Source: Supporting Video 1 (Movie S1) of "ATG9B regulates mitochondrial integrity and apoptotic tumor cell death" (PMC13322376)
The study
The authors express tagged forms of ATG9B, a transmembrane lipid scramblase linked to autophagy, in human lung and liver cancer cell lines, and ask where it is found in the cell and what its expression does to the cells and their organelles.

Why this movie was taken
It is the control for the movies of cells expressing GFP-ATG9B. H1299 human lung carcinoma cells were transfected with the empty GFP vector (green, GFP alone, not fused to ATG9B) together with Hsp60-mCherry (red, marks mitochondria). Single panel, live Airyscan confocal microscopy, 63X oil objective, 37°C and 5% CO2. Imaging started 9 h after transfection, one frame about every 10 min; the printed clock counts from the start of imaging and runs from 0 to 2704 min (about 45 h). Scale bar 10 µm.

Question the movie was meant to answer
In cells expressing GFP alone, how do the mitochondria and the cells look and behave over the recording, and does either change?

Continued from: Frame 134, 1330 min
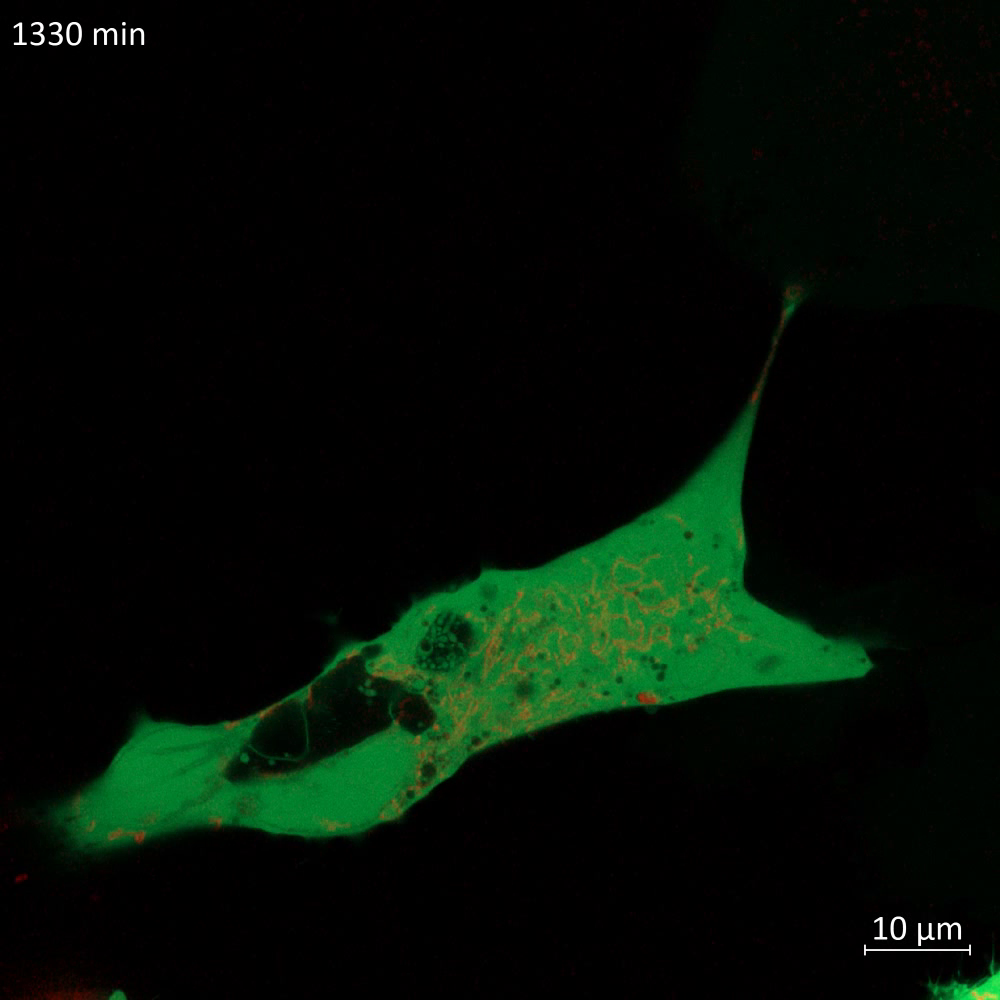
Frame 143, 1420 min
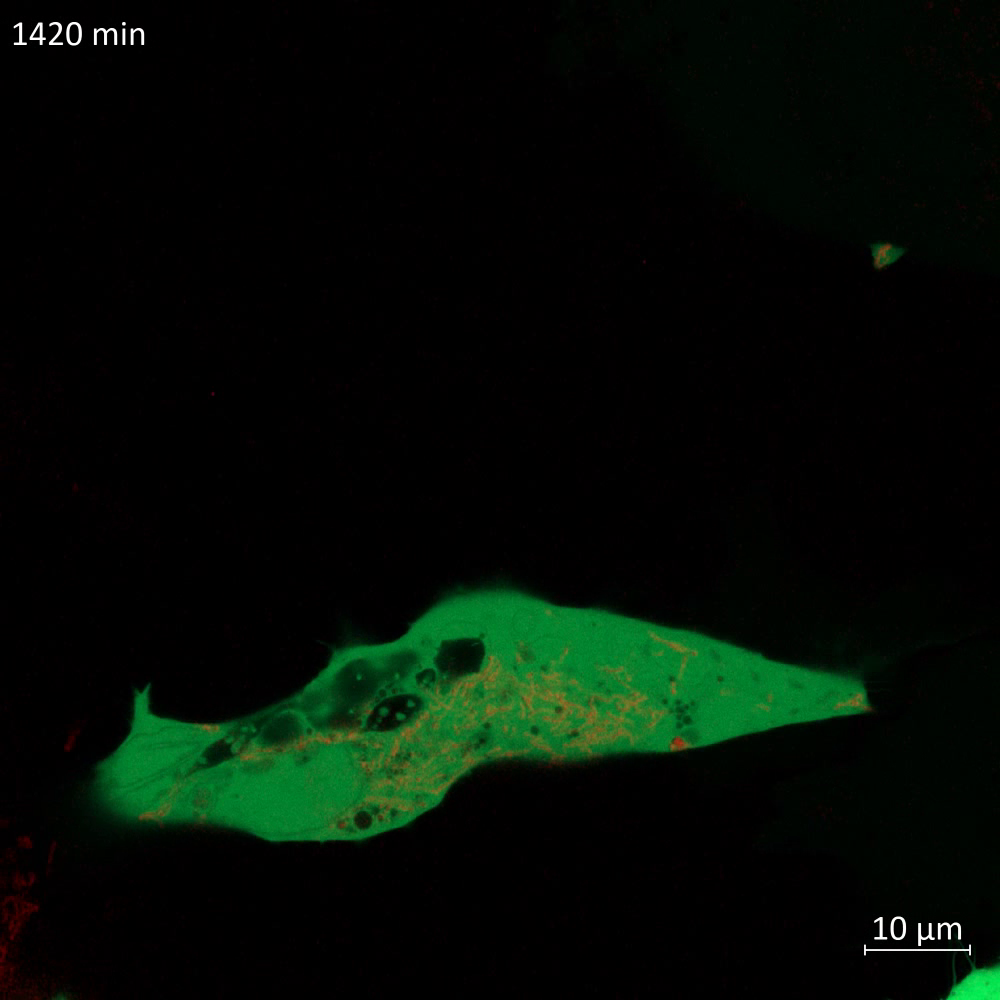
The cell loses its second tether and leaves a fragment of itself on the neighbour. The peak subsides mostly by 1360 min while the thread lengthens and fades, and by 1420 min no thread is visible and the corner has flattened into a spindle profile. Tension probably drained and then broke the strand. Its tip persists as a small GFP- and Hsp60-mCherry-positive piece that still moves with the receding margin, so it is stuck to the neighbour or taken up by it. It probably carries mitochondrial material.

Most mitochondria withdraw toward the cell's middle; a few line the collapsing corner and reach the arm tip, still threadlike.

The perinuclear vacuole divides into smaller compartments, some hazy with GFP and one holding GFP-positive globules. This suggests remodelling or partial shrinkage, although cytoplasm above or below could contribute, so vacuolation is not simply progressive. The Hsp60-mCherry clump shifts together with a nearby vesicle cluster, favouring a cell-associated body over loose debris.

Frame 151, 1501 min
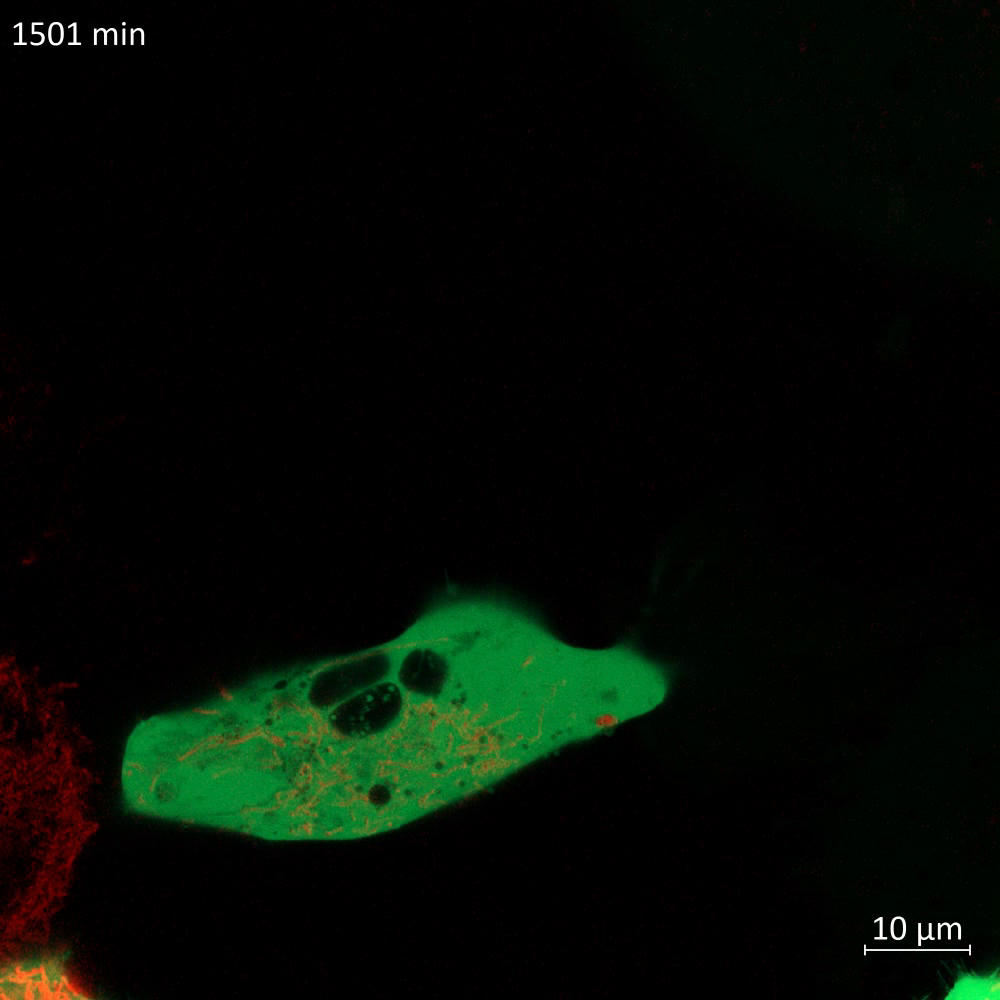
The cell retracts its long arm and compacts into a shorter, blunter body. The arm tip holds until 1431 min, pulls in about 9 µm by 1451 min, and withdraws further to about 19 µm in total by 1501 min. Its adhesions probably released stepwise under actomyosin tension. Hazy strands fan out from the tip over a very dim neighbour at 1461–1491 min; they are probably retraction strands still attached there, or part of the tip re-extended above the focal plane. The opposite spiked corner also rounds off by 1491 min, as an Hsp60-mCherry-positive, GFP-negative neighbour advances toward it.

Mitochondria stay threadlike and leave the shortened tip. The Hsp60-mCherry clump moves inward with the margin, further supporting a cell-associated body.

The perinuclear vacuoles consolidate into three large, smooth compartments by 1461 min, one still holding GFP-positive globules. Fusion and swelling probably resumed, so the earlier subdivision was not lasting recovery.

The fragment left on the neighbour shifts from its edge to 2–3 µm inside its outline by 1471–1491 min while dimming in both labels, and is barely detectable at 1501 min. It may have been taken up and degraded, or covered by the advancing margin and lost from focus.

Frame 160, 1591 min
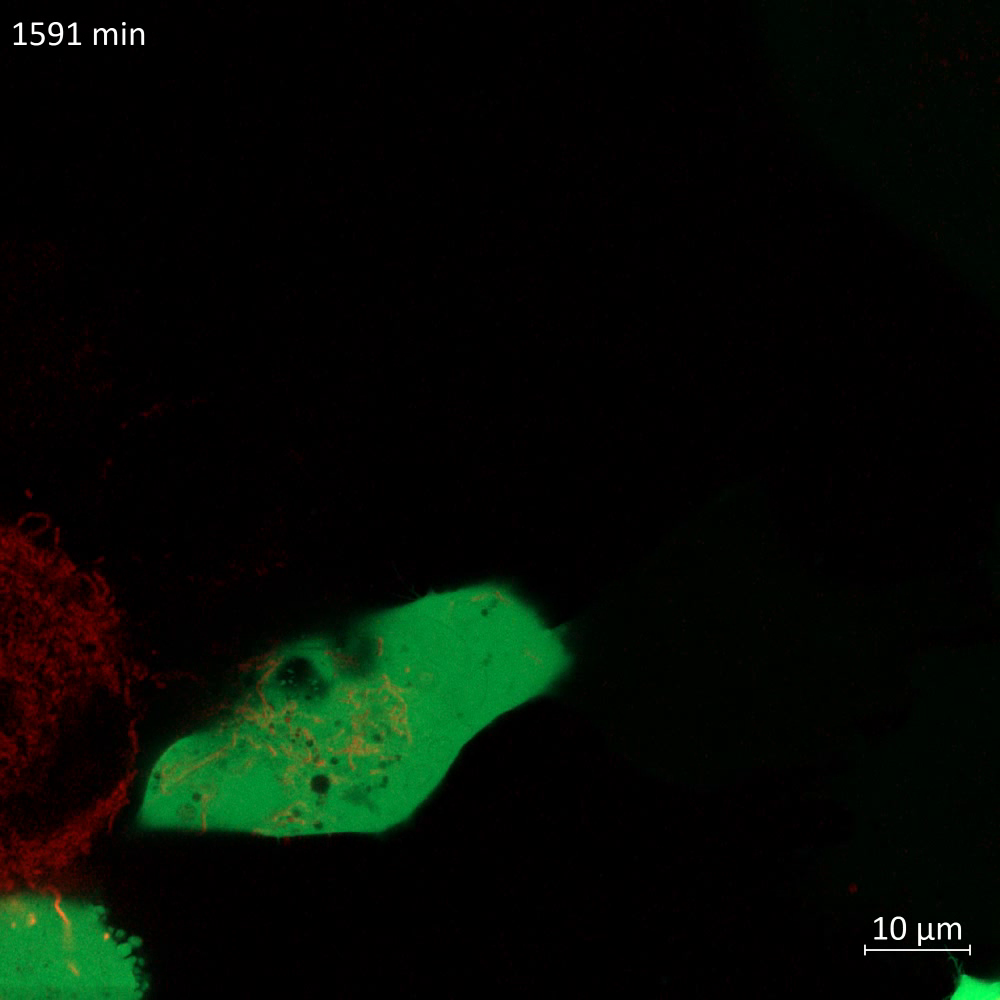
The cell finishes drawing in its arm, then holds a compact shape. The tip retracts about 9 µm by 1531 min and then stays put, while a lower corner sharpens with a concave edge beside it. Remaining adhesions probably now balance actomyosin tension. The Hsp60-mCherry clump is gone by 1521 min, shed, dispersed or out of focus.

The three large vacuoles dwindle in this plane. The outer one breaks into hazy compartments by 1531 min, while the others shrink mainly after 1541 min, leaving one clear compartment about 4 µm wide with GFP-positive globules. Membrane retrieval or fluid loss could explain this, but a thickening cell could also lift them out of focus, so recovery is not established.

Mitochondria remain threadlike, concentrated in the middle and sparse in the blunt arm.

The GFP-negative neighbour advances closer. At the lower border, a strongly GFP-positive cell alternates between a smooth margin with dense mitochondria at 1551 min and clustered blebs with only a few thick mitochondria from 1561 to 1591 min. So fast a change is probably a shift in the level seen, with blebs on its upper or lower surface; stress is possible, although its outcome is unknown.

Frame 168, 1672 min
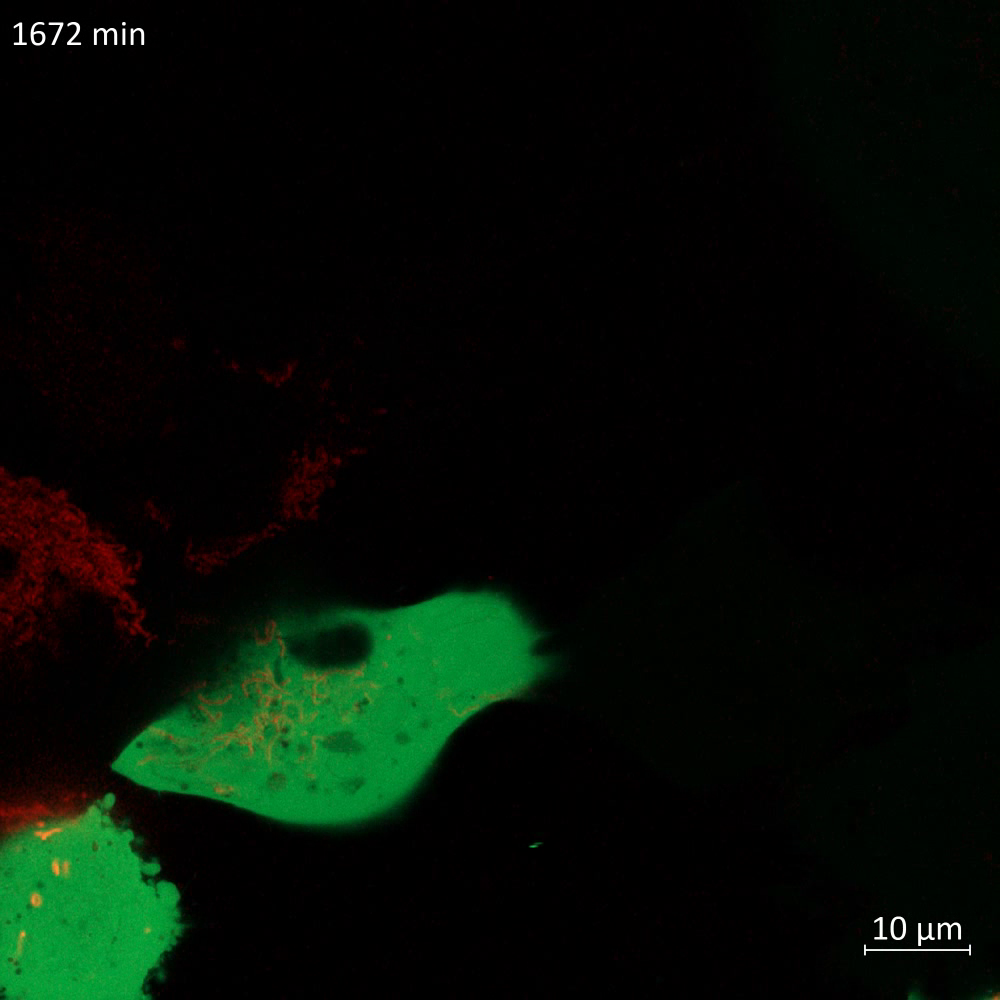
The cell holds its compact, anchored shape while redistributing tension. The sharp lower corner rounds into a convex belly by 1632 min, and the blunt end facing the neighbours narrows to a point, probably as adhesions release at one margin and persist at another. Mitochondria remain threadlike.

A hazy perinuclear compartment becomes a clear vacuole about 8 µm long by 1632–1642 min, while its globule-containing partner shrinks. The large vacuole almost vanishes at 1662 min and returns by 1672 min, too fast for likely emptying and refilling. Focus therefore probably explains part of the earlier dwindling, and vacuolation persists.

The strongly GFP-positive neighbour advances about 10 µm. At 1622 min it again shows a smooth margin, now with fine fibres and abundant threadlike mitochondria, then blebs again by 1632 min, so its blebbing need not mean death. The GFP-negative neighbour draws back beside the cell, while a mitochondria-filled arc, its own or another cell's, becomes visible above.

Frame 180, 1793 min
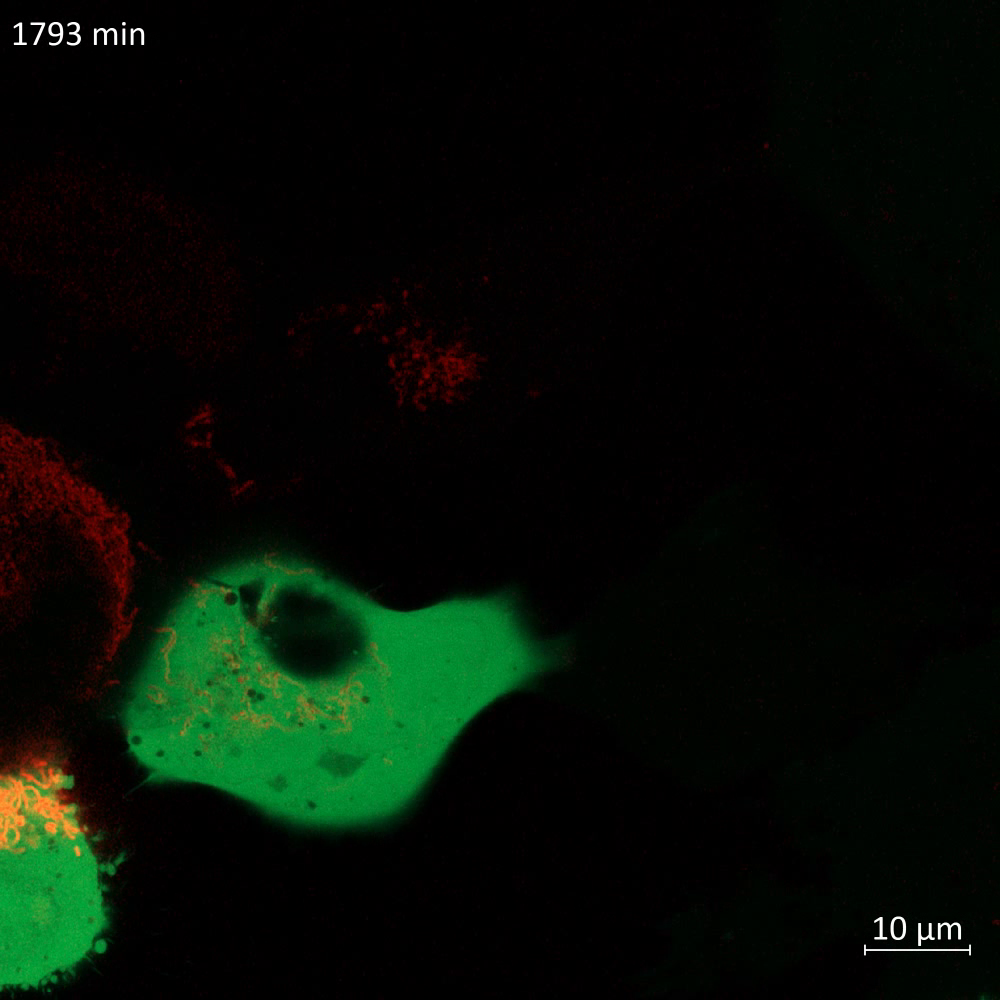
The cell spreads out its pointed end while its main perinuclear vacuole swells again. After slipping out of focus at 1692 min, the vacuole returns and rounds up by 1752 min, then reaches about 11 by 9 µm, from roughly 8 by 4 µm. Fluid influx or fusion probably drives this, although focus exaggerates some of it. A smaller compartment joins it, separated by a cytoplasmic strand carrying threadlike mitochondria.

The margin over the vacuole comes into focus and bulges, and the tip becomes a blunt edge with fine fibres at its lower corner, probably because adhesions were released. Mitochondria curve around the vacuole without broad fragmentation. The mitochondria-free belly, with dim angular patches, is probably the nucleus and its nucleoli.

The mitochondria-filled arc draws away and gathers into a cluster, so it belongs to another cell. The strongly GFP-positive neighbour retreats about 7 µm, its blebbing eases, and dense threadlike mitochondria come into view, arguing against its death so far.

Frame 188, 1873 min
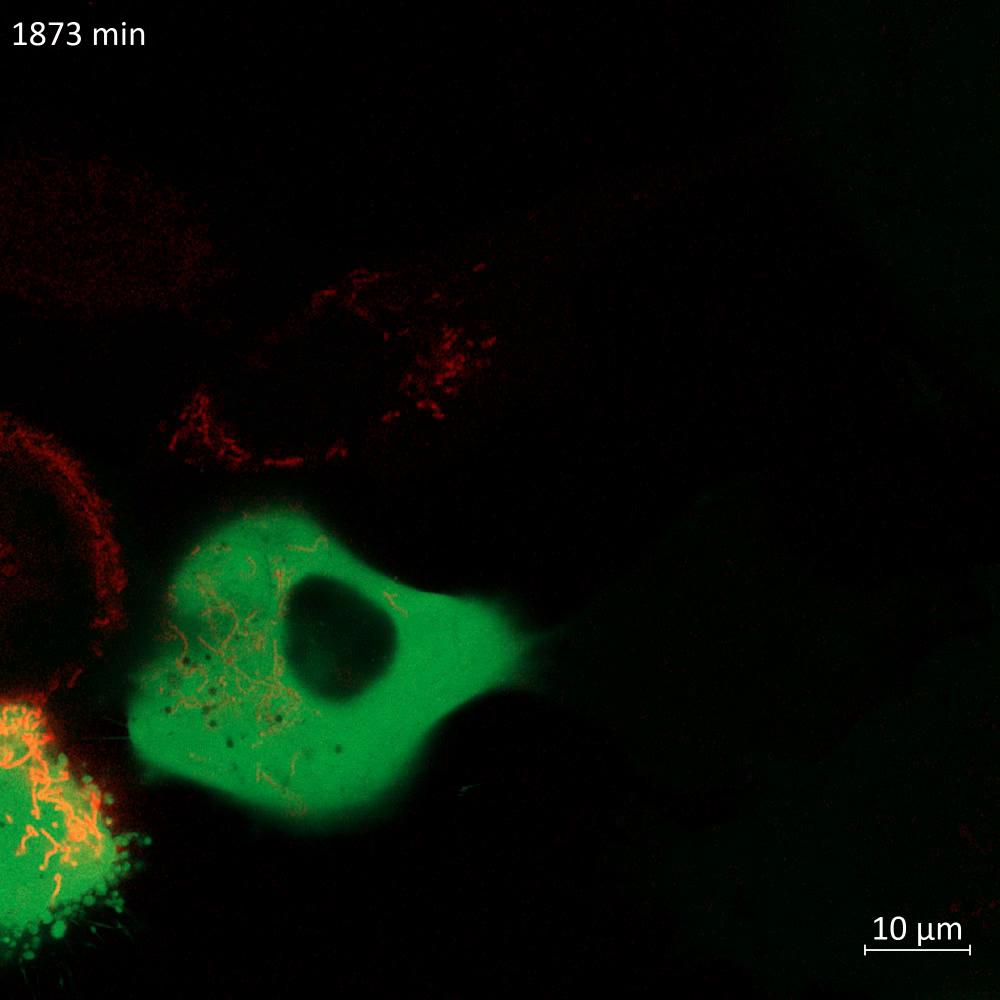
The cell's perinuclear vacuole consolidates into one large, clear compartment as the cytoplasm around it rearranges. The mitochondria-bearing strand and the smaller compartment beside it are gone by 1823 min, and the main vacuole rounds up by 1843 min, reaching about 11 by 12 µm. Fusion plus fluid uptake is likely, although the partner could have left the plane. The margin above bulges outward by about 5 µm, so the vacuole now lies deeper in the cytoplasm.

Mitochondria spread from beneath the vacuole into the region facing the neighbours as long, curved threads, showing that swelling displaces the network without fragmenting it. The fibre-bearing lower corner retracts and rounds by 1863 min, probably as adhesions release. The presumed nucleoli disappear, perhaps out of focus.

The strongly GFP-positive neighbour shows fewer blebs around 1843 min, then dense ones by 1863–1873 min, while its mitochondria stay threadlike. The GFP-negative cell above reveals mitochondria encircling an oval, presumably its nucleus.

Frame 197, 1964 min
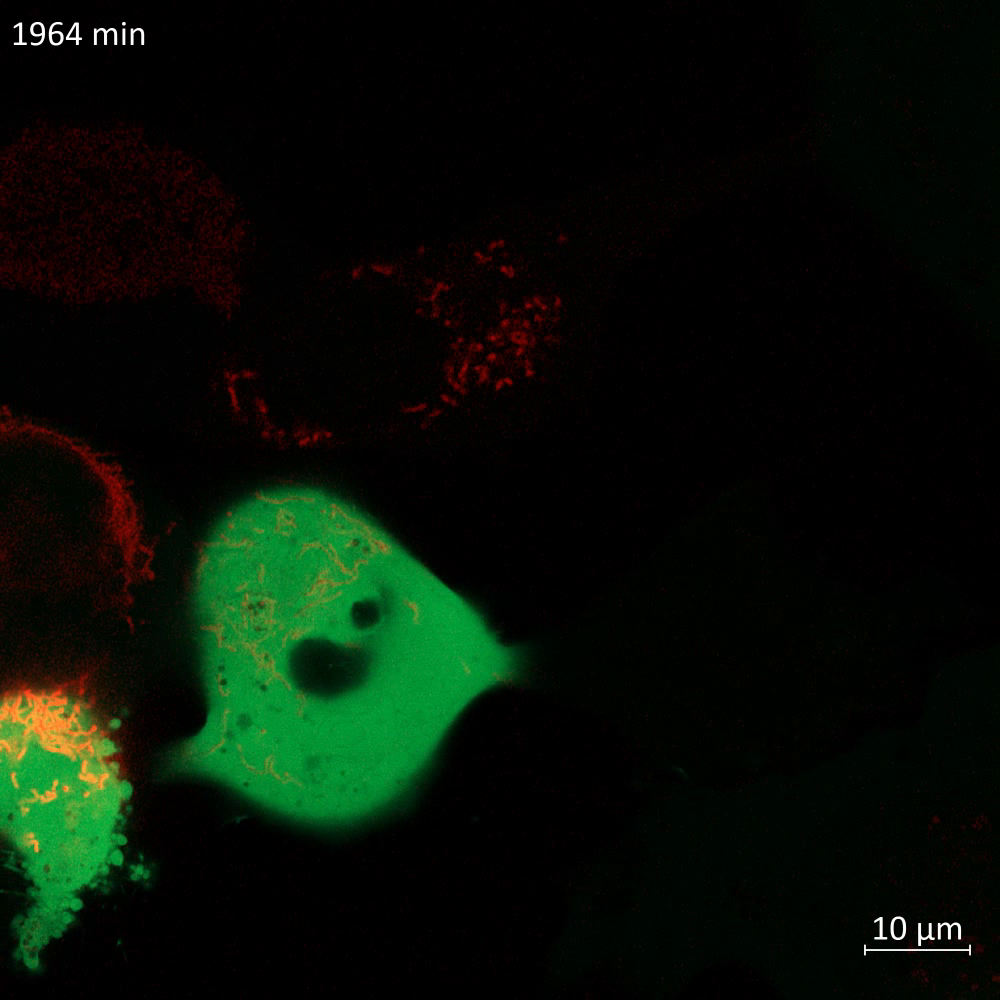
The cell's giant perinuclear vacuole breaks up, and cytoplasm reclaims much of the space in this plane. It is still a single compartment at 1883 min, but by 1903 min a thin, curved GFP-positive partition divides it. By 1964 min a main vacuole of about 8 by 6 µm and a smaller one of about 3 µm remain. Membrane fission with fluid loss is plausible, but partitions return at 1944 min after seeming absent, so abutting vacuoles moving through focus could explain part of the shrinkage.

The margin facing the strongly GFP-positive neighbour draws in from about 1924 min, leaving a concave edge and a tapered corner, probably an adhesion resisting actomyosin tension. The opposite arm keeps its tip while its concave upper side fills out. Threadlike mitochondria shift toward the upper body without broad fragmentation.

The strongly GFP-positive neighbour still blebs, yet its mitochondria remain threadlike. The GFP-negative cell above increasingly shows short rods and rings, perhaps fission, though sectioning could shorten their appearance.

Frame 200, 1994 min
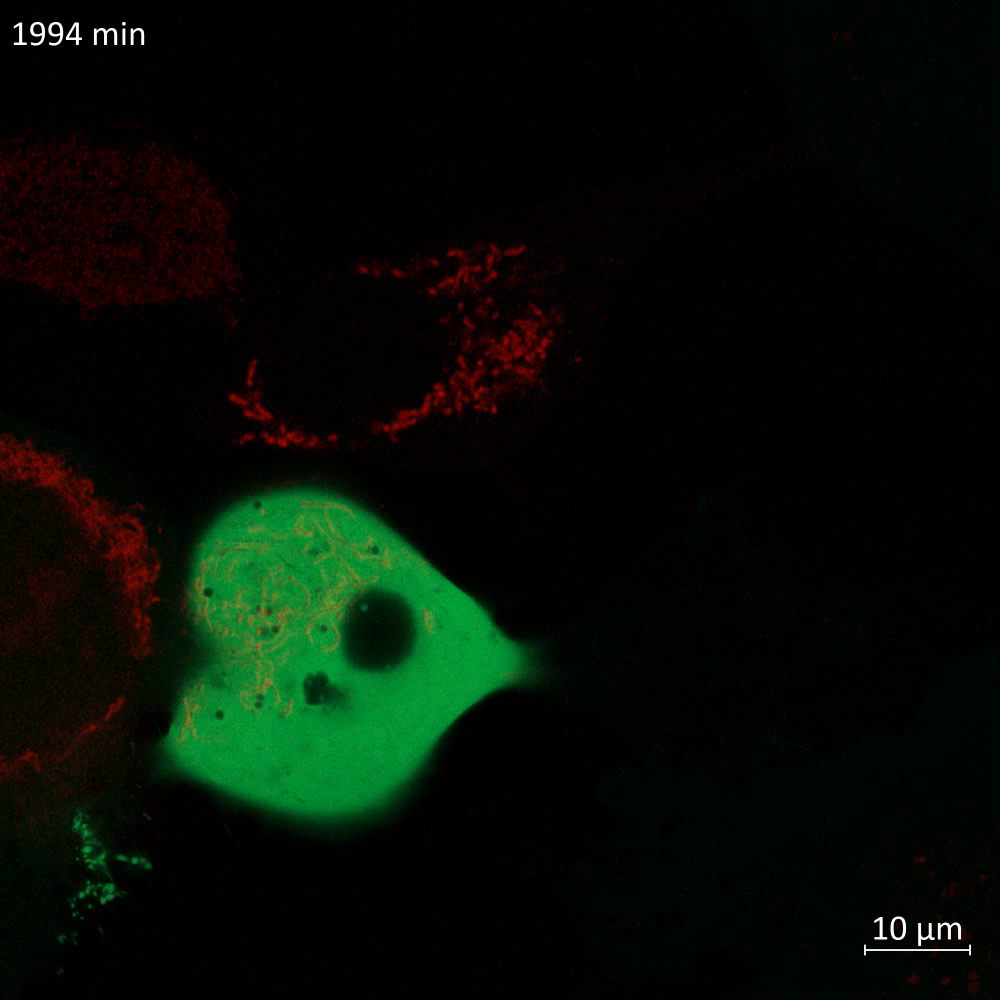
The strongly GFP-positive neighbour gives up its place beside the cell. It still blebs at 1974 min with threadlike mitochondria, but by 1984 min it is a small oval body with a few punctate mitochondria, and by 1994 min only GFP-filled fragments and fibres remain. It probably rounded up and detached or died, leaving adherent blebs and retraction fibres, although lifting out of focus could look similar. My earlier case against its death is now weaker. The adjacent GFP-negative cell's mitochondria line the border of the vacated space.

The cell's vacuoles exchange dominance: the smaller one swells to about 7 by 8 µm while the larger becomes lobed and dwindles. Fluid transfer, fusion or shifting focal level could explain this, so vacuolation persists. The tapered corner shortens, and mitochondria stay threadlike, tangled in the upper lobe.

The cell above still shows short rods and beads, crowded into a crescent around its nucleus, with no clear return to threads. Short mitochondria seen in successive frames favour fission, although sectioning still contributes.

